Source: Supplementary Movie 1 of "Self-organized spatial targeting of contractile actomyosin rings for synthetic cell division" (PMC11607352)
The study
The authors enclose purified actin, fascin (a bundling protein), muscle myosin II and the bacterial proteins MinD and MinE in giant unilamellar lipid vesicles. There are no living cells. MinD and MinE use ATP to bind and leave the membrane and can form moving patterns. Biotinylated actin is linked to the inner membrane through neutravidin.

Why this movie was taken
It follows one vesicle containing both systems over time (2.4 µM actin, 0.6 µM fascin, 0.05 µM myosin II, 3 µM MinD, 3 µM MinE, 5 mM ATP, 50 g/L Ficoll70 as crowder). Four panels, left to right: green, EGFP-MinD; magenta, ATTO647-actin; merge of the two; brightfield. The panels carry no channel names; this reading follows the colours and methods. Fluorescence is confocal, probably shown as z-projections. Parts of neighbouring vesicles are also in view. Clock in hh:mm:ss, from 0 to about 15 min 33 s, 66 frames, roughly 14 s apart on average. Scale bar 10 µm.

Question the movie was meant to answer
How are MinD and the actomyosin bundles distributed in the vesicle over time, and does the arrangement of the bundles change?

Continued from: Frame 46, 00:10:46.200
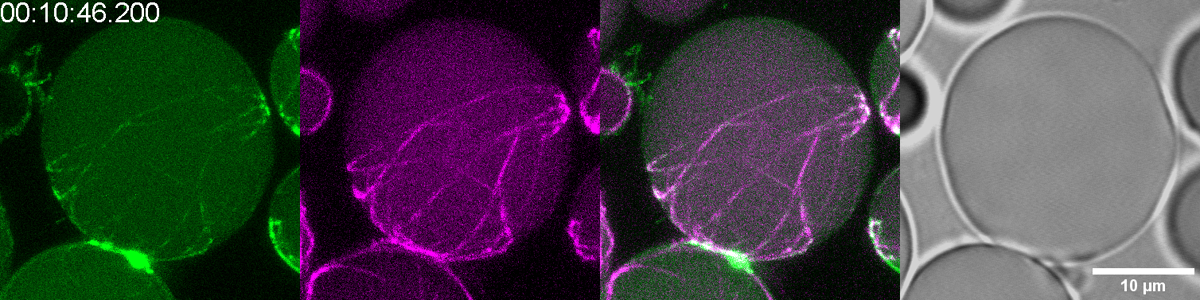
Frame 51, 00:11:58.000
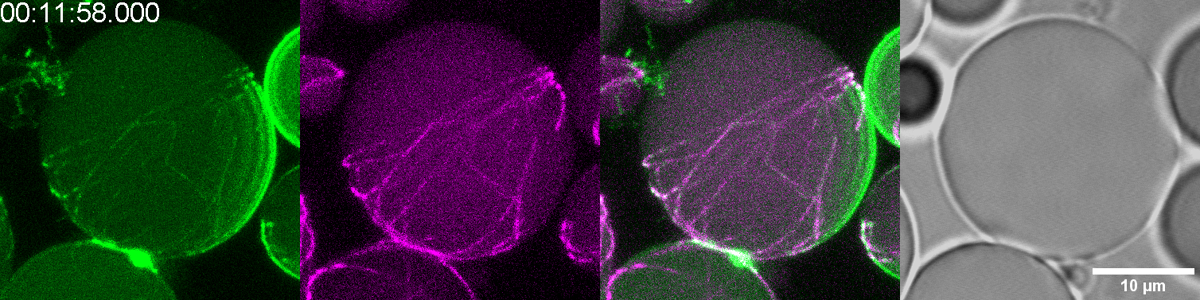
MinD is rebinding the lower-right membrane after the long lumenal pause that usually precedes this pole. It stays lumenal through 704 s, then by 718 s a growing cap, not yet at full strength, runs from beside the right actin node toward the lower contact. The matching early stage last appeared at 546 s, so this cycle took about 172 s, longer than the earlier 144 s intervals at this pole: the oscillation has begun to slow.

The right node climbs about 2.5–3 µm during the MinD-free frames, then roughly another micrometre as the cap forms. The last step fits MinD pushing tethered bundles, but the larger, earlier drift needs elastic recoil or myosin, so my view that fascin and tethers hold the displaced network was only briefly true. The network can evidently recover much of the last displacement without bound MinD. The cables also straighten between the two nodes before the cap, suggesting tension. The left node hardly moves.

In the small left neighbour, actin lining the rim gathers into a band with a bright corner while diffuse actin still fills a rounder outline, so the network has probably rearranged without deforming the vesicle. No furrow has formed in the central vesicle.

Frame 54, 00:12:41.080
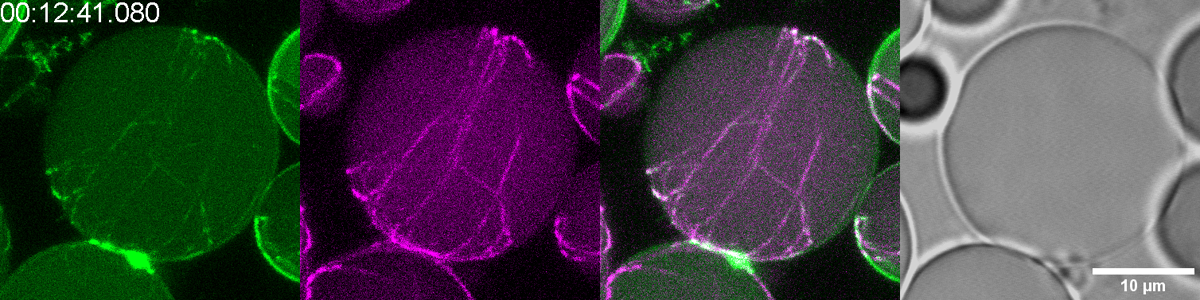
MinD completes another lower-right attachment phase, and the actin network swings toward the upper pole while it lasts. The cap peaks at 732 s, dims but stays broad at 747 s, then is lost by 761 s as the lumen refills, consistent with MinE-stimulated release.

The right actin node climbs about 3, 2.5 and then 1.5–2 µm per interval, much faster than the drift before the cap formed, and stays at the cap's upper end while it stands. The left node and lower anchors move far less, so simple vesicle rotation cannot explain this. As at 560–588 s, the climb follows this cap, which again favours MinD pushing tethered bundles. The final step spans cap collapse, so elastic recoil or myosin may contribute.

The cables, which ran shallowly between nodes, now run steeply from the node into a kinked, branched web, probably still cross-linked by fascin. Meanwhile, the upper right-hand neighbour loses membrane MinD as an actin band spreads along its rim, perhaps the same exclusion. No furrow has formed.

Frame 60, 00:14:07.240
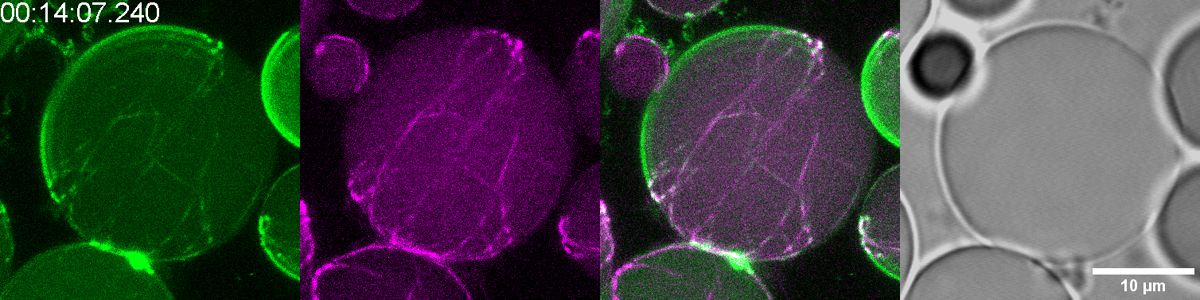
MinD has rebound the upper-left membrane, but only after a lumenal pause lasting from 761 to 833 s. My statement that lower-to-upper handovers are quick no longer holds. Strong caps at this pole are now about 244 s apart, so the oscillation continues but has slowed. Falling ATP or more lingering MinE could do this; neither is measured.

During the long MinD-free pause the right actin node and branched web stay nearly still, unlike the earlier drift. As the cap appears at 847 s, the node slides about 2 µm down the rim and sits at its end, which favours MinD displacing tethered bundles over continuous myosin contraction.

The upper right-hand neighbour shows this more clearly. Actin lines its rim at 790 s while MinD is weak, then gathers at the lower edge at 804 s as MinD binds there. An actin node then travels up the rim about 3 µm per interval at the expanding cap's front, probably swept by MinD, though part of this vesicle is out of view. No furrow has formed in the central vesicle.

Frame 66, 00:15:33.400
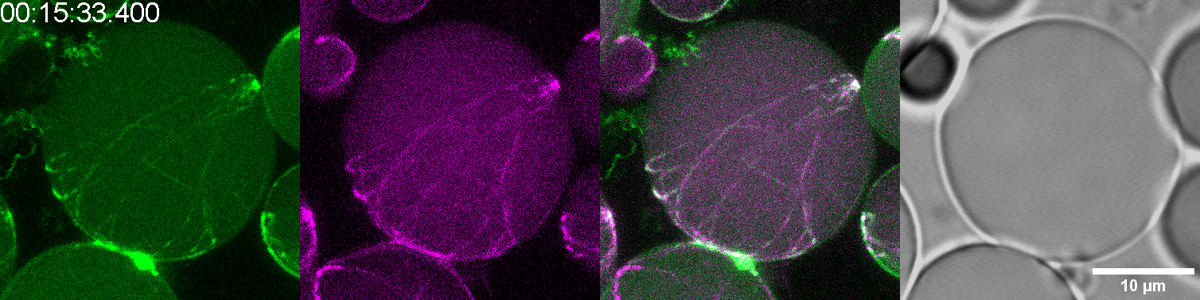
MinE has probably ended another upper-left MinD phase, and the actin network again stays displaced. The cap holds at 862 s, is nearly gone by 876 s, and MinD remains lumenal to the end.

The right actin node slides about 3 µm down the rim while the cap stands and 1.5–2 µm as it collapses. It then slows, stops and drifts back perhaps 0.5 µm, probably by elastic recoil. Its cables swing into long arcs toward the left node, repeating the flattening at 617 s. This favours MinD pushing tethered bundles, held afterwards by fascin and tethers.

In the upper right-hand neighbour, actin bundles reappear low on the visible rim at 904 s and climb about 4 µm per interval while membrane MinD fades. My claim that MinD's advancing front sweeps them is therefore incomplete: the bundles may track a MinD-poor zone behind a circulating wave.

The central bundles reposition repeatedly with MinD but form neither a stable ring nor a furrow.

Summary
The vesicle holds two ATP-driven systems on one membrane. MinD binds cooperatively and is probably released by unlabelled MinE. Fascin bundles actin, neutravidin tethers it to the membrane and myosin II can slide it. MinD began in the lumen, then capped the upper-left membrane (00:43) and the opposite side (01:55), oscillating pole to pole with lumenal pauses. The lower pole rebound MinD about every 144 s for three cycles, then after about 172 s. The upper pole was less regular, with intervals of about 115–158 s and a last one of 244 s. The axis turned most clearly at 06:42 and had turned back by 09:20.

Early on, actin bundles shifted and splayed between fairly fixed anchors. From 06:42 they clearly rearranged around MinD caps. The right node slid down the rim around an upper cap (07:40–08:23), climbed with lower-right caps (09:06–09:48, 11:58–12:41) and slid down with upper-left caps (10:03–10:17, 14:07–14:36). Its swings grew from about 1–2 µm to several micrometres per cap. It also climbed 2.5–3 µm without MinD (10:46–11:44), so elasticity, myosin or both act too. Fascin and tethers hold displaced bundles only partly between caps. The vesicle stayed round apart from flattening at contacts.

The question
The movie answers the descriptive question clearly. MinD alternates between lumen and opposing membrane caps, while the bundles form an asymmetric web that does change. Compare 00:00 and 03:07, with similar anchors, with 06:42, where an arc borders the cap, and with 10:03 and 15:33, where cables take new courses. The densest actin often lies at cap edges or on the less-covered side, although some strands remain inside caps.

Cause is answered only partly. Repeated reversal of node movement with cap position favours MinD pushing tethered bundles. MinDE waves on flat membranes likewise carry lipid-anchored streptavidin into MinD-poor zones, but do not carry static FtsZ networks, which cannot diffuse (PMC6158289). Without MinD-free or myosin-free controls in this movie, myosin, elastic recoil and tilt remain possible. No stable ring or furrow formed.

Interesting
1. EGFP-channel streaks along actin are absent at 00:00, grow until about 08:20 and then stay. Actin bundle contrast is constant during that growth and later falls by about half while diffuse actin changes little. Fixed bleed-through is therefore unlikely, and streaks also grow in Supplementary Movies 2 and 3. MinD may accumulate on bundles, or ATTO647 may photoconvert. Confidence is high that the signal grows, low on its cause. Test: omit EGFP-MinD, vary illumination and bleach the streaks.

2. The oscillation has unequal half-cycles, a turning axis and a late slowdown, yet the lower pole kept a steady interval for three cycles. Actin might bias where MinD binds, while ATP depletion might slow it. Confidence is high in the pattern, low in the cause. Test: compare actin-free vesicles, regenerate ATP and label MinE.

3. In the upper right-hand neighbour, actin repeatedly lines the rim when membrane MinD is low and leaves it when MinD is high (for example 00:57–03:50). Later, bundles climb the rim three times (about 12:27–13:10, 13:24–14:07 and from 15:04), perhaps following a MinD-poor zone behind a circulating wave. Pattern geometry could then determine whether actin shuttles or circulates. Confidence is moderate for the exclusion and low for circulation because the vesicle is cropped. Test: image whole vesicles in three dimensions with and without myosin.

